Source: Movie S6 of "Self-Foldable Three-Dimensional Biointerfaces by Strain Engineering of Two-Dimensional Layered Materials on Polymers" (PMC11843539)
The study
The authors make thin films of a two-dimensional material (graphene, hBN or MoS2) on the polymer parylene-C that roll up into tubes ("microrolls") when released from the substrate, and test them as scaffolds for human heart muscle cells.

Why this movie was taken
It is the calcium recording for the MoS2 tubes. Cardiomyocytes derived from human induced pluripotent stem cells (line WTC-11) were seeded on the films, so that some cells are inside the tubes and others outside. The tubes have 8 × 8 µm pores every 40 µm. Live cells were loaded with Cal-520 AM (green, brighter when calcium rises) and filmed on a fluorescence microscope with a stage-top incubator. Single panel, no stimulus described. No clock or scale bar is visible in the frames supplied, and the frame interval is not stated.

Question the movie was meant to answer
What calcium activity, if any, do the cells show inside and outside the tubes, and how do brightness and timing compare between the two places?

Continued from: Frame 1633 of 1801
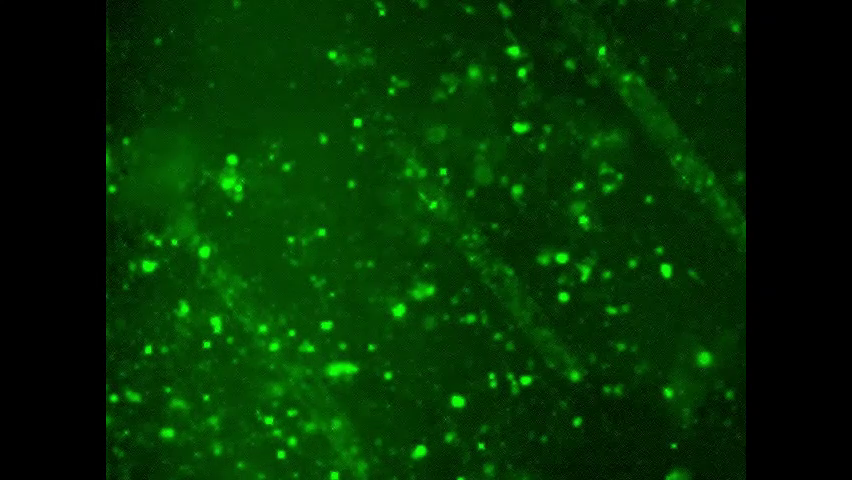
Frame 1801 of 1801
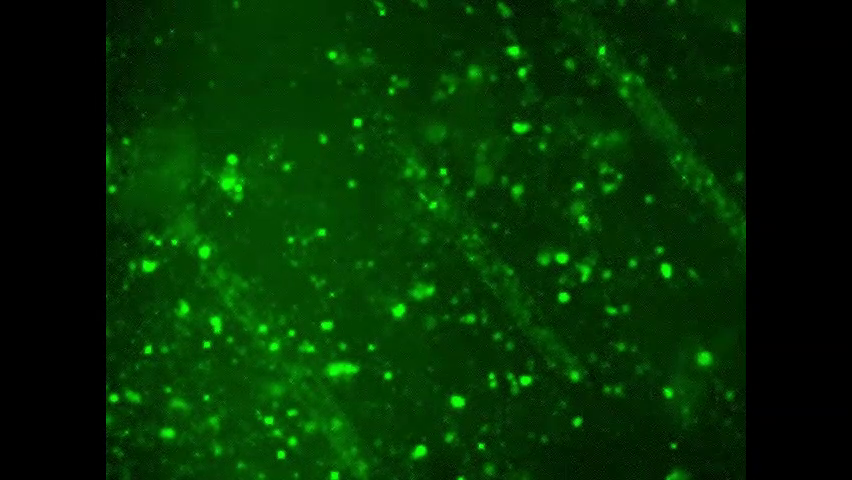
The recording ends with the same cell bodies still cycling. The one at the edge of the right-hand roll adds four transients, reaching 39 upstrokes in all at a median interval of 46 frames and with no fall in peak height. The lobe on the left-hand roll adds about four, the body at its lower edge about three, and the elongated body outside that roll two. Their timing stays unrelated, which fits separate cells or small spheroids, each with its own pacemaker.

Longer-lasting changes also remain. The small body near the upper edge, between the middle and right-hand rolls, ends about two and a half times brighter above background than it began, so a lasting calcium rise in one stressed cell is possible, though a shift in focus is not excluded. The large body beside the middle roll keeps its slow swings.

The second diffuse patch, the haze and the smooth roll stretches never show a cycle. Bodies overlapping the rolls may lie inside them, or on their outer wall, and this view cannot tell which.

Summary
Compact cell bodies, probably single cells or small spheroids, show spontaneous calcium transients throughout the recording, both along the rolls and outside them. In iPSC-cardiomyocytes such transients depend on L-type calcium entry, ryanodine-receptor release and SERCA reuptake [PMC3069979]. The clearest beater sits at the edge of the right-hand roll. It gives 39 upstrokes in 1801 frames, 44 to 52 frames apart, each rising within about 4 to 8 frames, holding a plateau and decaying over about 24, with undiminished peaks. A faint lobe on the left-hand roll (about 41 upstrokes) and a body at that roll's lower edge (about 35) beat less evenly, with pauses.

Outside, an elongated body beside the left-hand roll fires about 26 times. A large body beside the lower end of the middle roll makes slow elevations (steep rises near frames 153, 317, 853, 1017 and 1569), and another at the field's edge beyond the left-hand roll swings as slowly. The extended smooth stretches of the rolls and the diffuse hazes show no cycle, and no roll visibly moves. Many other compact bodies show no clear beat. The frame interval is unknown, so frames cannot be converted to seconds.

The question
Cells cycle in both places, with the caveat that a body overlapping a roll may be inside it or on its outer wall. The median interval is about 46 frames at the right-hand roll, 42 and 48 frames for the two bodies at the left-hand roll, and 64 frames for the elongated body outside. Other outside bodies range from weak, faster flicker (one near 42 frames) to the slow swings. With so few bodies and overlapping values, this is no inside-outside difference in rate. Timing is independent: pairwise correlations between ten active bodies are all 0.15 or less in size, so there is no shared wave or fixed delay.

Brightness cannot be ranked either. The regular roll-edge beater brightens about two and a half times above its local background, more than the other beaters, but several bright bodies reach the display limit, which hides part of their transients, and dye load, focus and film differ. A rhythm like the regular beater's would have been seen in the smooth middle- and right-hand-roll stretches at about 5% of their signal, so these are quiet at that level; slower, irregular or very brief events could be missed. The movie shows activity on MoS2 rolls, not an effect of MoS2 or confinement.

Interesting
The bodies keep separate clocks, and some pause for about 90 to 130 frames and restart. Weak coupling between isolated clusters is the likely reason; I am fairly confident of the independence, less of its cause. Pacing one cluster, or staining for connexin 43, would test it.

Several bodies change without beating. The small one just below a bright elongated body near the upper edge, between the middle and right-hand rolls, brightens about 2.5-fold, mostly between frames 450 and 1200. Half of a paired body between the left-hand and middle rolls rises in steps by about frame 160. A small body near the cluster above the left-hand roll dims by over 40% around frames 360 to 480. Calcium overload or dye loss in stressed cells is possible, as is a change in focus. A calcium-insensitive reference dye and a death stain would separate these.

The right-hand roll alternates smooth and speckled stretches throughout. Smooth stretches could be unloaded or resting cells, or the film itself. Confocal imaging with nuclear and troponin staining, compared with unseeded and undyed rolls, would show which, and would settle whether the beating bodies lie inside.

